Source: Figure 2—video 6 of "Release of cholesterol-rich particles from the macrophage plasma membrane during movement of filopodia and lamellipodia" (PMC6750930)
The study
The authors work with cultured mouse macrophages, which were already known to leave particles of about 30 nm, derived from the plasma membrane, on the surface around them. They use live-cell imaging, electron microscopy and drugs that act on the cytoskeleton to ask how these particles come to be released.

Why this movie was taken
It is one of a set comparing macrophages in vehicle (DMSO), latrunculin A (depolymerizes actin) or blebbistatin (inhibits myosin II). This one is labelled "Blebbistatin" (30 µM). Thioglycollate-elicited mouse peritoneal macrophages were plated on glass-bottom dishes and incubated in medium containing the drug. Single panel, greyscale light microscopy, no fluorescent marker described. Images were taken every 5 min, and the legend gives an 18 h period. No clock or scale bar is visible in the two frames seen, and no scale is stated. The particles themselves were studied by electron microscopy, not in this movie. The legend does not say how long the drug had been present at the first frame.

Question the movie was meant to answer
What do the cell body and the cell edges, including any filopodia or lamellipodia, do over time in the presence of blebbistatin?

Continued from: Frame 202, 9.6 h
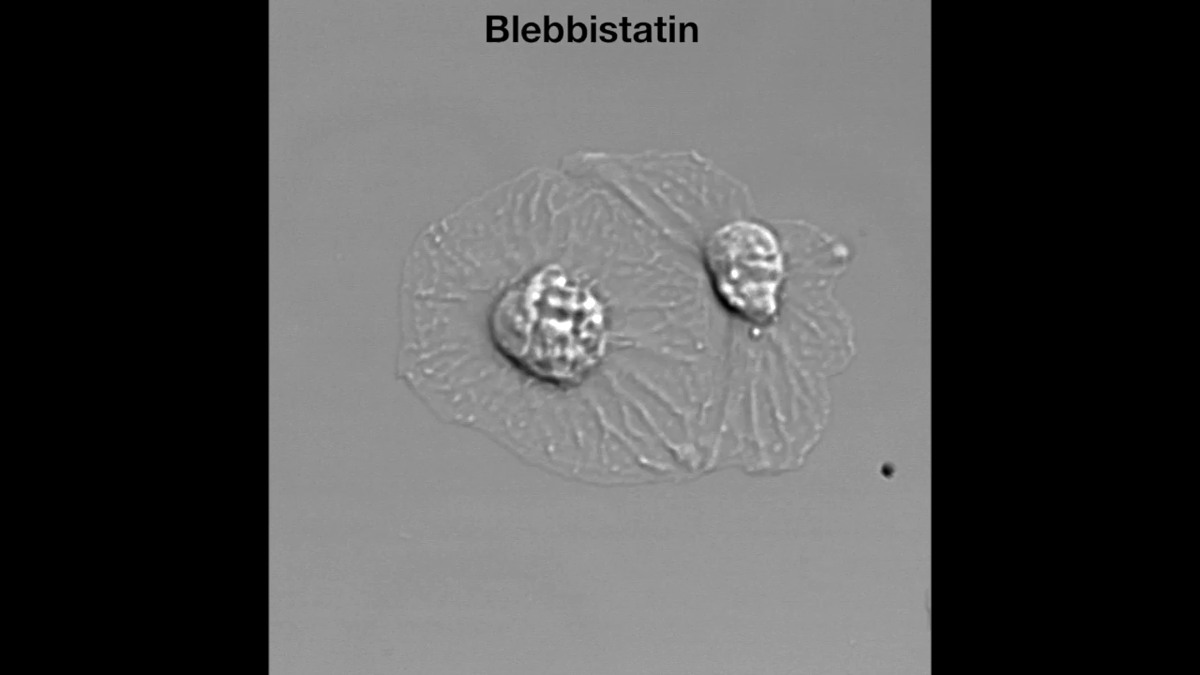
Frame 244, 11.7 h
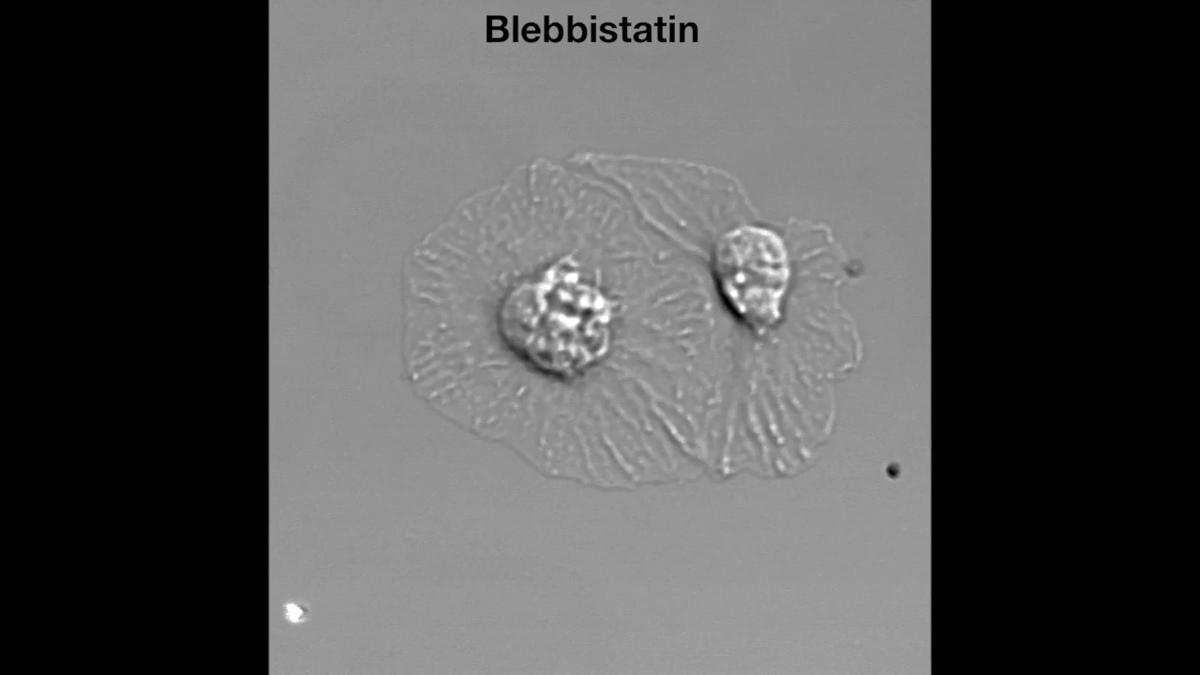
Both macrophages still hold their ground while reworking their edges; small shifts of the bodies are matched by the speck on the glass, so they are not travel. The neighbour's outer edge smooths, splits into two lobes around a deep notch near 11.0 h, refills within about 20 minutes, then notches again. Uneven actin polymerization probably drives this cycle, with withdrawal from actin flow, membrane tension or residual myosin. Its overlapping upper flap narrows to a folded point beneath a smoother upper arc.

The granule below its body lingers at the tip for about an hour, appears farther out between one image and the next near 10.9 h, drifts evenly back by 11.3 h and is no longer distinct at the end. A quick outward step followed by a slow, steady return, at much the same pace as before, would fit microtubule transport outward and inward flow of actin or membrane back. It may not be one granule, because two briefly coexist, and vesicles such as lysosomes can run both ways on microtubules (PMC9452499).

In the larger cell, a thread briefly links the body to the upper margin, leaving the body's top pointed, which suggests local pulling or an organelle track. Contact-facing threads shorten while lower ones become radial again. The round knob on the neighbour's outer lobe vanished early, supporting debris. No long retraction fibres appear.

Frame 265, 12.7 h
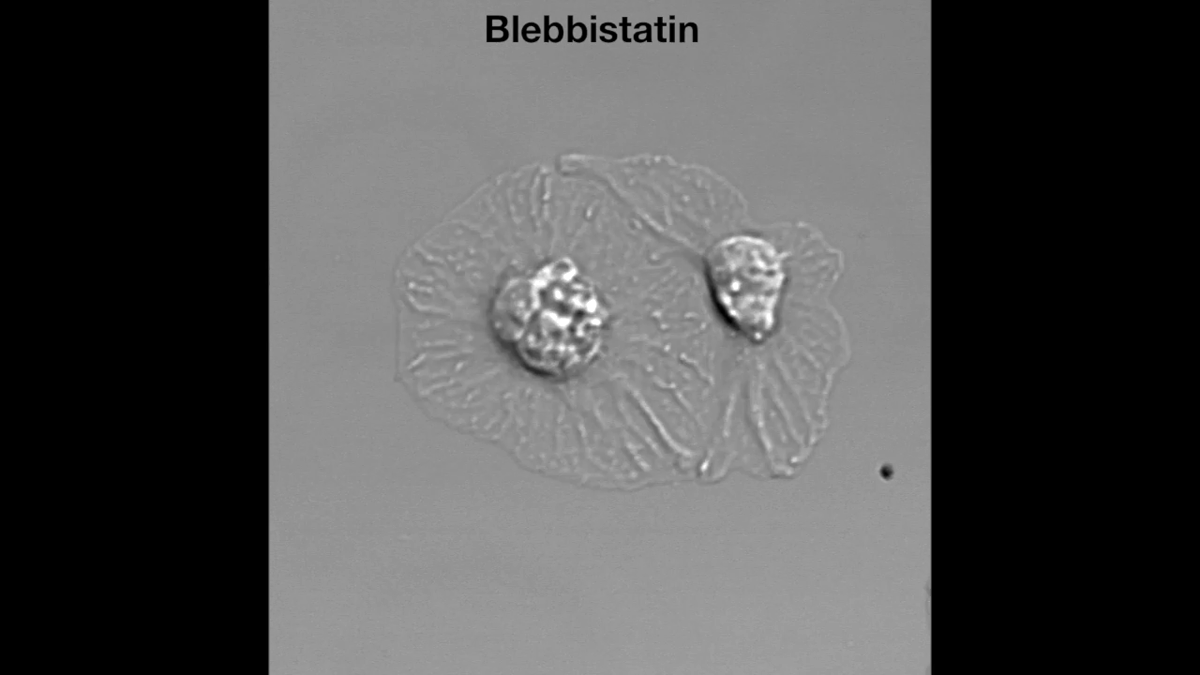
Both macrophages remain anchored and well spread, with edge activity now concentrated in the neighbour. The larger cell's outline and body hold steady once the field's small drift is allowed for, so protrusion and inward flow still balance there. The neighbour's upper margin breaks into an angular step near 12.0 h and becomes a lumpy arc by 12.7 h. Its lower outer notch fills while the outer lobe draws in slightly, making a more even edge that ends in a squared lower corner. Local actin polymerization probably fills the gaps; actin flow, membrane tension or residual myosin could drive withdrawal.

The neighbour's folded flap blunts and creeps a little farther over the larger cell. Its body shifts slightly toward the lower fan, and a bright granule reappears at its tip by 11.8 h and stays there, so shuttling has paused, if this is the same granule.

The larger body's pointed top rounds off, so any pull there was temporary. Its contact-facing threads turn radial, then scatter, while a long lower thread persists through most of the hour. No long retraction fibres appear.

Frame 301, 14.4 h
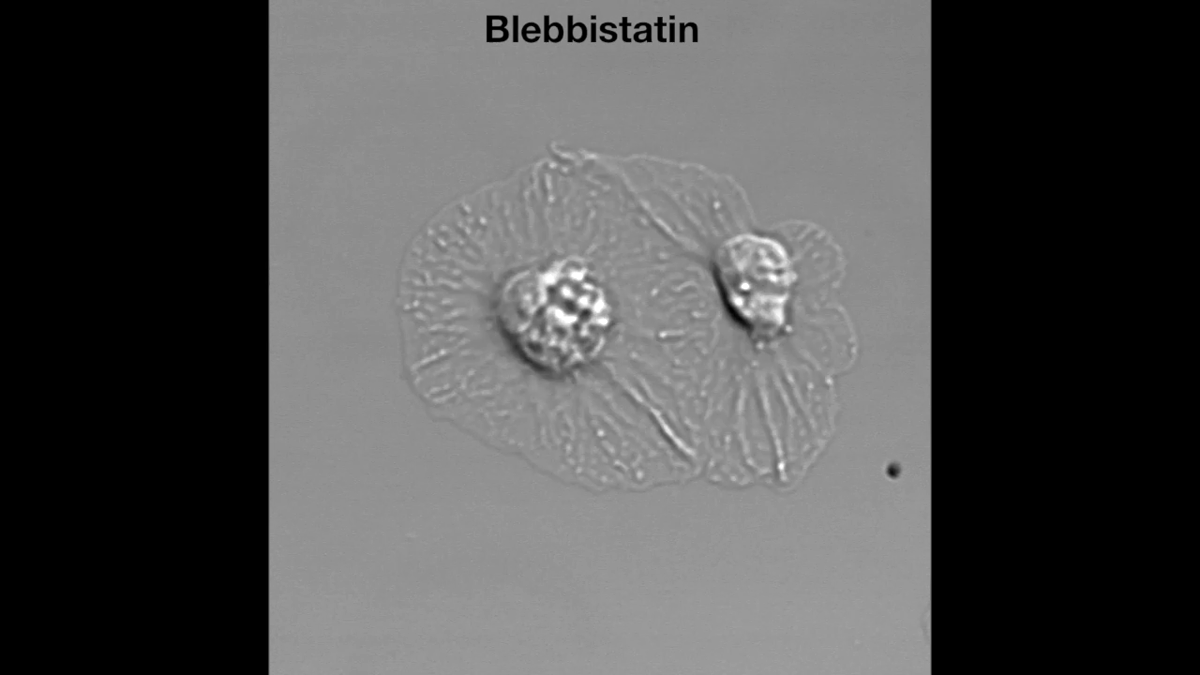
Both macrophages remain anchored while their edges keep cycling, and their bodies barely move beyond the field's drift, so by 14.4 h blebbistatin has still not given way to travel. The neighbour's outer edge crumples briefly near 13.0 h, smooths, then splits into two rounded lobes with notches beside them. From about 13.4 h its lower fan pushes out a narrow, blunt projection, by about a quarter of the body's width, with a thick thread running into it, while the folded notch nearer the larger cell largely fills. Uneven actin polymerization probably drives these changes. Its overlapping flap sharpens from about 13.2 h and ends as a small hook just beyond the shared margin; a curled ruffle fits, though a short filopodium or retraction remnant is possible.

The neighbour's tapered tip blunts, and from 13.5 h several granules gather where straight threads fan into the lower lamella. This fits an organelle corridor, but I cannot safely treat the earlier granule as one shuttling vesicle.

In the larger cell, several lower threads give way to one thick, long thread by 14.4 h, perhaps a membrane fold or aligned organelles. A refractile pair seen at 13.5 h is gone by 13.8 h, consistent with loose material drifting through.

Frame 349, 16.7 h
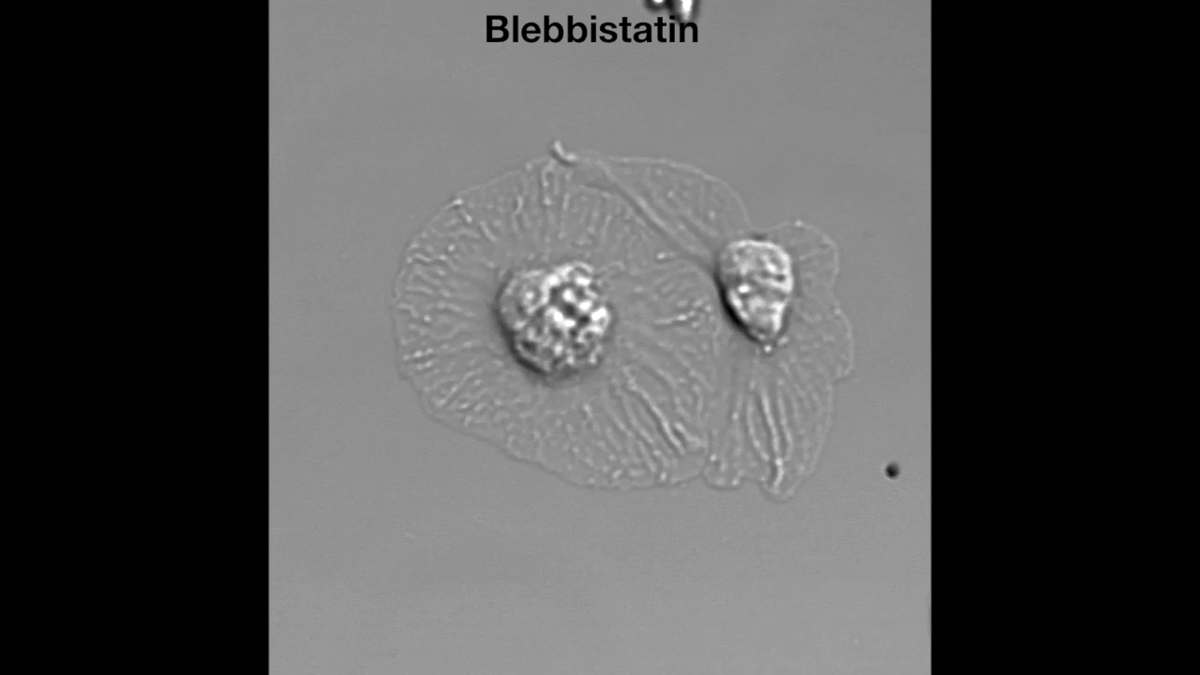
Both macrophages remain anchored, and the neighbour's outer lamella again fills its gaps: the deep notch between its two lobes is largely gone by 14.8 h, leaving a scalloped, angular edge. The blunt projection of its lower fan persists and sharpens by 16.3 h, with a notch beside it, while the margin above its body draws in, so lamella is being moved from the upper to the lower side. Thick threads run into this projection, so microtubule-guided organelles or a membrane fold may extend there while actin polymerization pushes locally; slower or withdrawing edge alongside would also sharpen it. The blunt tip of the neighbour's body tapers again by 15.6 h and stays pointed toward those threads, which fits a recurring mechanical link.

The neighbour's overlapping flap repeatedly compacts, flattens and re-forms a hook, ending as a smooth band with a larger curl. This makes a dynamic ruffle likelier than the static retraction remnant I allowed earlier.

In the larger cell, the single thick lower thread gives way from 15.2 h to several roughly parallel ones, so the radial corridor outlasts its individual threads. No long retraction fibres appear.

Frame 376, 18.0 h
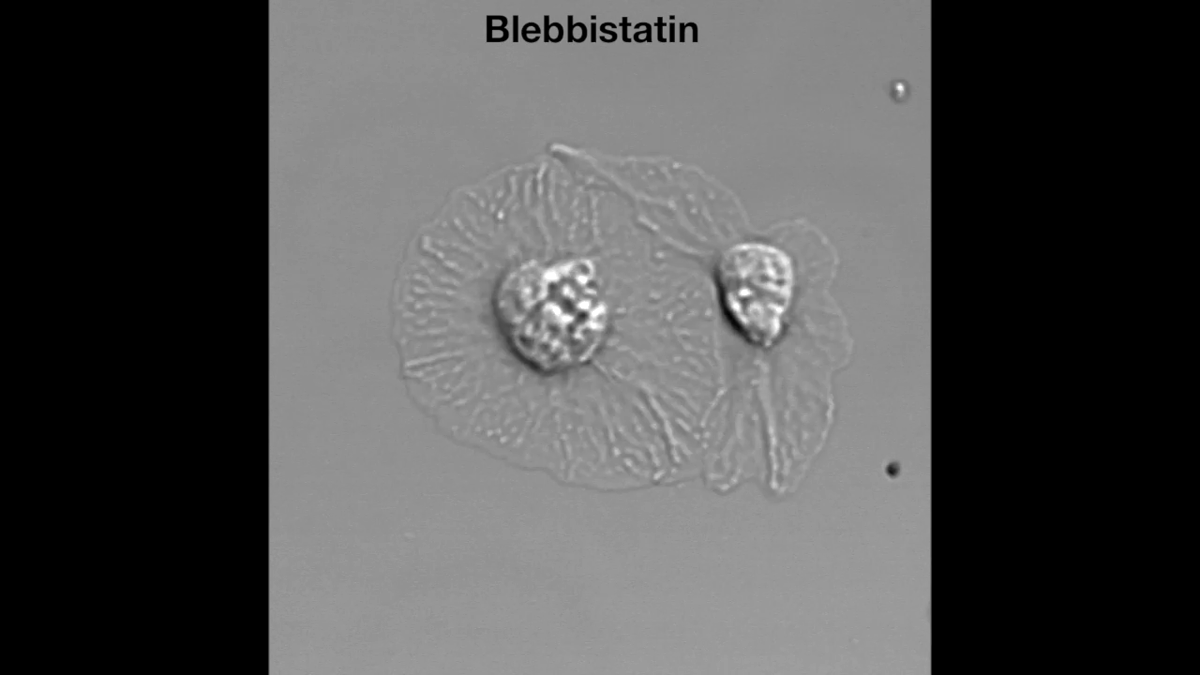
At the end of the movie, both macrophages remain spread and anchored: with myosin II impaired, local edge and membrane remodelling has run without sustained travel. The neighbour's curled hook flattens by 17.1 h, then re-extends by 17.6 h into a straight point just past the shared margin, while the smooth band behind it breaks into branching lines. That again fits a folding ruffle, probably driven by actin polymerization.

Below the neighbour's body, several parallel threads give way to one thick thread, which by 18.0 h runs from the tapered tip into the blunt projection. Aligned organelles or a gathered membrane fold could produce this, and the notch beside it deepens.

The larger cell holds its area and its outer threads stay strongly radial. Contact-facing threads lengthen around 17.6 h, then scatter.

Neither cell leaves long retraction fibres in any image. In the companion vehicle movies, by contrast, some macrophages elongate, travel more than two body widths and trail fine fibres, although others stay put; the difference fits blocked rear retraction and polarization, but the cells are few. The 30 nm particles are unresolved, so their release cannot be judged here.

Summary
Each macrophage holds a thick body within a thin, adherent lamella. Actin polymerization probably pushes the lamella outward, since cells in a companion latrunculin A movie stay round, while actin flow, membrane tension and residual myosin II could draw it back. The pair spread continuously but ever more slowly: together they ended covering about half as much glass again, with half of that gain by 3.0 h, three quarters by 5.7 h and nine tenths by about 8.6 h. Both cells spread by similar fractions at first; after about 7 h nearly all net gain was the larger cell's.

The neighbour then mostly redistributed lamella. It opened and filled notches (for example near 11.0 h), extended a folded flap along the overlap, drew in the margin above its body, and lengthened its lower fan, with a blunt projection from about 13.4 h. Its body moved about a fifth of its length toward the upper margin by 4 h, then slid back past its start toward the lower fan. The two bodies moved apart, mostly before 4.6 h; the larger travelled about 0.4 of its width, nearly all by 9.6 h. Neither migrated away. Threads in the larger lamella, coarse and tangled at first, became finer and, from about 11 h, strongly radial despite continual turnover. All times assume 18 h; only 126 distinct images exist, which at 5 min would span about 10 h.

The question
In blebbistatin, both bodies stay thick and attached, reshape, and separate slowly (0.0, 4.6 and 18.0 h). The edges remain broad, thin, lamellipodium-like sheets that protrude, scallop and locally withdraw throughout. No long filopodia or retraction fibres appear, although the neighbour's flap ends in a short point at 18.0 h, and very fine processes could be missed. Withdrawal therefore continues with myosin II inhibited, and a granule drifting evenly inward (8.6 to 9.6 h) suggests that inward flow does too; in fibroblasts such flow is nearly insensitive to blebbistatin (PMC5299216). The other blebbistatin movie opened shows the same: a disc-shaped cell that spreads by about half with its body in place. In two vehicle movies some cells become elongated, travel more than two body widths and trail fine fibres, while rounder ones stay put. Blebbistatin thus appears to suppress elongation, travel and long-range retraction, but not lamellipodial activity itself. In other macrophages the cost to shape change and speed depends on the matrix (PMC10881148). The cells are few, prior exposure is unknown, and particle release is unresolved.

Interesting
1. Lamellar threads become radial in the larger cell (0.0 versus 11 to 18.0 h). Organelles may align along microtubules, or membrane may fold under radial tension. The change is clear; the identity is uncertain. Image mitochondria, lysosomes, microtubules and membrane together, then add nocodazole.

2. The neighbour's flap creeps along the overlap, repeatedly folding and re-extending to a point (3.7, 12.7 and 18.0 h). One cell may be ruffling over the other, using it as a substrate. The folding is fairly certain; which cell lies on top is not. Label the two cells differently and image in three dimensions, comparing contacting with isolated cells.

3. The bodies separate while the lamellae stay in contact (mostly 0.0 to 4.6 h), and the neighbour's body later follows its lengthening lower fan, tapering toward the threads there (3.7 to 18.0 h). The spreading lamella may drag each body, or microtubules may position it. The movements are clear; the mechanism is a guess. Use traction microscopy, cut the threads by laser, and compare vehicle cells.

